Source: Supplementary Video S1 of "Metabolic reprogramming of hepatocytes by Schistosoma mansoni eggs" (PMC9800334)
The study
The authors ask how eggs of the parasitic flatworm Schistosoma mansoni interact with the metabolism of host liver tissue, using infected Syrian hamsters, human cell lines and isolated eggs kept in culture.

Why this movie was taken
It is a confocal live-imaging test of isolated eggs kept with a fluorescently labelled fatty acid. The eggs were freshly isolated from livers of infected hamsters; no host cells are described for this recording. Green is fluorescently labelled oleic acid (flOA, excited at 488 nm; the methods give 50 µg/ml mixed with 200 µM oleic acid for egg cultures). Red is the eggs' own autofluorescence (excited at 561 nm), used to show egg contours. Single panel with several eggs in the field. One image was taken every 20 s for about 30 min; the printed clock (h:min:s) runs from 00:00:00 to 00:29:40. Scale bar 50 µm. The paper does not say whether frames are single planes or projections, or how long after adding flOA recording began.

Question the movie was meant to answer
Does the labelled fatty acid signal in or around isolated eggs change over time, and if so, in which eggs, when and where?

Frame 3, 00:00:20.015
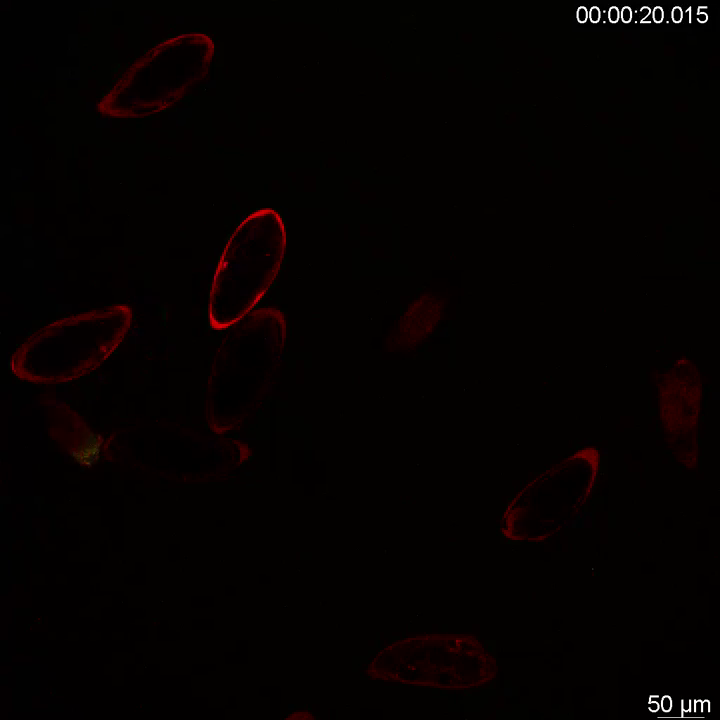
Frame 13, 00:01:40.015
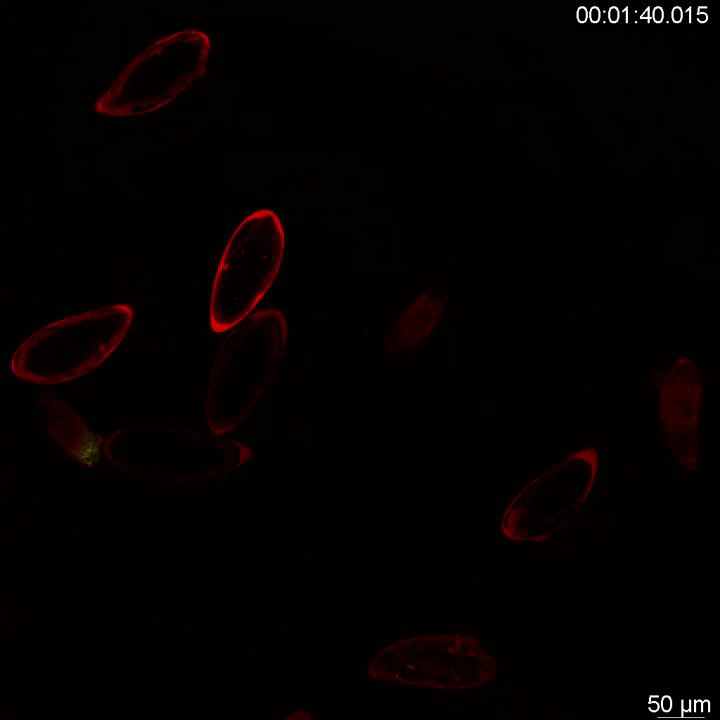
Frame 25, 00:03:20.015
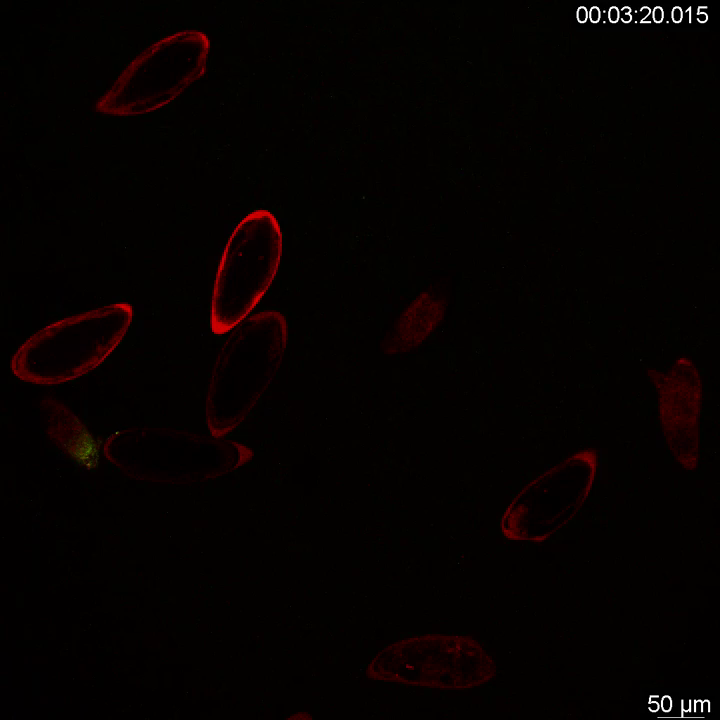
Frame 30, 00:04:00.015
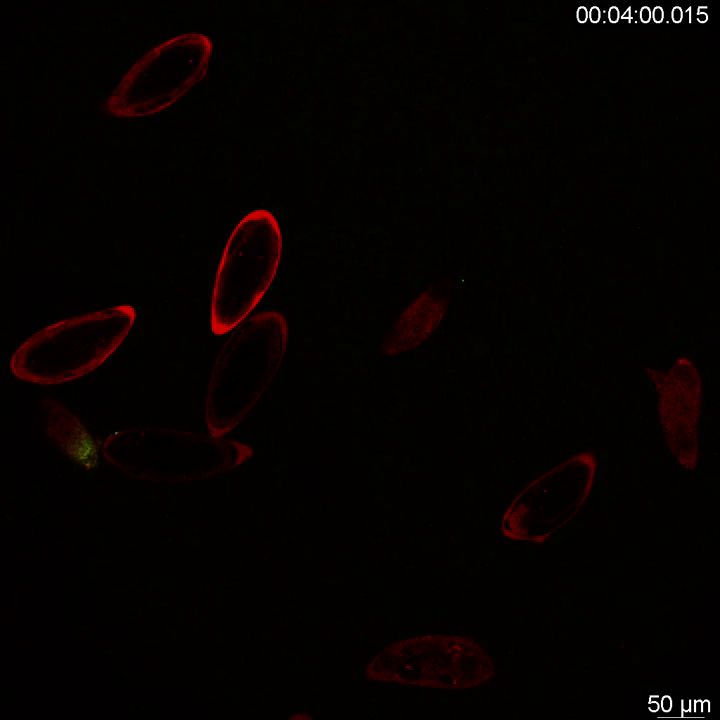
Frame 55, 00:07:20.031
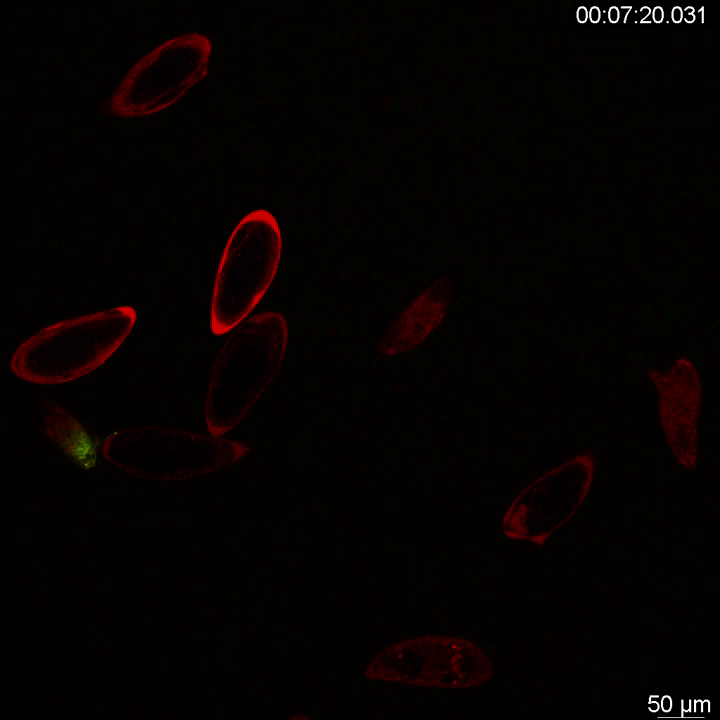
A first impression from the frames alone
Uptake looks all-or-none: one egg gains about tenfold while its neighbours gain nothing detectable. Seen: the labelled egg rises to about eleven times its early value, and it still gives about ten times that value once the section has returned near its starting depth, while other eggs a few micrometres away keep dark interiors. A graded difference in permeability across a population would be expected to give some intermediate eggs. Inference: the egg has crossed a threshold state (dead, damaged, close to hatching, or at another developmental stage). If flOA-positive eggs are the compromised ones, bulk uptake by egg cultures could be dominated by a small subset. It could equally be the only egg mature enough to take up lipid. The movie cannot choose.

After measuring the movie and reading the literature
One egg in ten takes up fatty acid
In a field of ten parasite eggs bathed in a glowing fatty acid, one of ten fills steadily over half an hour while nine of ten stay darker than the surrounding fluid; the paper's supplement already says that only 2-3% of such liver eggs do this.

Schistosome eggs taken from hamster liver were bathed in fluorescent oleic acid and filmed for half an hour. Does the lipid enter all eggs a little, or a few eggs a lot?

What cannot be tested comes first: no death dye, killed eggs, staging or large sample accompany this movie, so it cannot say why an egg loads, nor show a two-peaked distribution.

What is seen: lipid enters 1 of 10 eggs. Its mean green rises from 4.1 to 62.6 by 28 min and still stands at 52.1 after the late refocus. The fold is about 5 to 15 depending on the region measured. The rise is nearly linear (R2 0.996) and spreads from one end. The egg is already positive at the first frame, so no switch is filmed: 'all-or-none' describes which eggs load, not how.

The other 9 of 10 are darker than the medium: 0.00-0.11 against 1.0-1.45, black silhouettes at high gain. This holds where red is almost absent and in two eggs cut near the surface, as the labelled one is. One of the nine, at the right edge, has a statistically positive trend, but of 0.007 grey levels, caused by its moving edge. Label below about 2% of the positive egg cannot be excluded, because display black is clipped. Focus drift does not explain the difference: neighbours' red returns to or below its early level while the labelled egg stays bright.

The source paper already reports this minority. The S14 legend states that 2-3% of liver-derived eggs take up the lipid from medium, at 10 min and 18 h, and the Fig. 2 legend about 3% after co-culture, against nearly 100% of pre-matured in vitro-laid eggs. The S14 picture itself could not be opened. No liver-egg intensity distribution was found.

What marks out the minority is open. The labelled body is small, shows no separate red shell outside the green, and has a strand at one end, as a damaged egg or exposed larva might. Against that, two unlabelled eggs are cut about as small, bleed of green into red blurs the shell, and its motion is no different from its neighbours'. The paper favours active uptake: 4 C and fixed donor cells reduce it, but in co-culture, which does not settle the state of the rare liver egg. In a related species a dye marks dead eggs. A death dye with flOA on hundreds of liver eggs would decide it. The observation is sound and already in print; the compromised-egg reading is plausible and untested.

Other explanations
1. Damaged, dead, hatching egg or exposed larva (about 0.45, inferred). For: the labelled body is small (green outline about 93 x 43 px against 124-141 x 57-65 px for separable eggs cut through the middle); its red and green edge peaks coincide, with no separate red shell outside the green; a strand projects from one end; the paper saw labelled hatched miracidia. Against: two unlabelled eggs are cut just as small (110-115 x 43-47 px at frame 213; 81-113 x 38-49 px at frame 224); a tilted section could explain size; flOA bleed into red (slope 0.42) blurs the shell. Motion test run: frame-to-frame red change in the labelled egg (0.11 of its spatial contrast) lies inside the range of the nine others (0.05-0.32), so motion does not single it out as dead or alive; this measure is confounded by uptake, drift and compression. 4 C reduces uptake, but that was with in vitro-laid eggs and HepG2 donors.
2. Immature or otherwise competent live egg (about 0.45, inferred). For: nearly 100% of pre-matured in vitro-laid eggs label. Against: in vitro-laid eggs take up label at every maturity tested, so stage alone does not predict a 3% minority.
3. Focus drift creating the rise (below 0.05 for the whole effect; it does change the fold). Red in other eggs about doubles early and the last section differs. But green remains x4.6-13 above frame 3 after refocus, when neighbours' red is at or below its early value.
4. Autofluorescence (below 0.05). Miracidia are green-autofluorescent (PMC12971022), but a steady rise in 1 of 10 does not fit.
5. Section geometry hiding label in the others (below 0.05). Two unlabelled eggs are cut near their surface, like the labelled one, and read 0.
6. Other eggs load after a longer delay (below 0.1). The count is still 2-3% at 18 h.

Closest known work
PMC9800334 (source, opened) is the nearest: the same phenomenon, counted as 2-3% of liver eggs, called active uptake by living eggs without a viability test per egg. What is left as new is small: the linear time course and end-first filling of 1 egg, and the measured exclusion of dye by 9 of 9 neighbours. PMC6524036 (opened, S. haematobium): Hoechst 33258 marks dead eggs, citing Sarvel et al.; same idea of a dye entering a subset, but another species and a nucleic-acid dye. PMC12971022 (opened): S. mansoni eggs and miracidia are green-autofluorescent; no label or time course. PMC8968628 (opened, review): cholesteryl ester uptake and S. japonicum eggs; no egg-to-egg heterogeneity in the passages read.

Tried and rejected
Focus drift: changes the fold, not the contrast between eggs. Saturation: negligible. Compression hiding weak green under red: darkest interiors still 0. Section geometry: two surface-cut eggs also read 0. Trend in each of nine neighbours: one formally positive (right edge, rho 0.67, 0.000 to 0.007), traced to its edge moving in the mask. Motion as a sign of life: uninformative. Repeated frames: each exposure is held for 2-3 file frames, so kinetics were fitted at distinct clock times. Sudden threshold event: none seen. Sizes at frame 224 merged or split some eggs, so the main comparison uses frame 213 for neighbours and the green outline for the labelled egg.

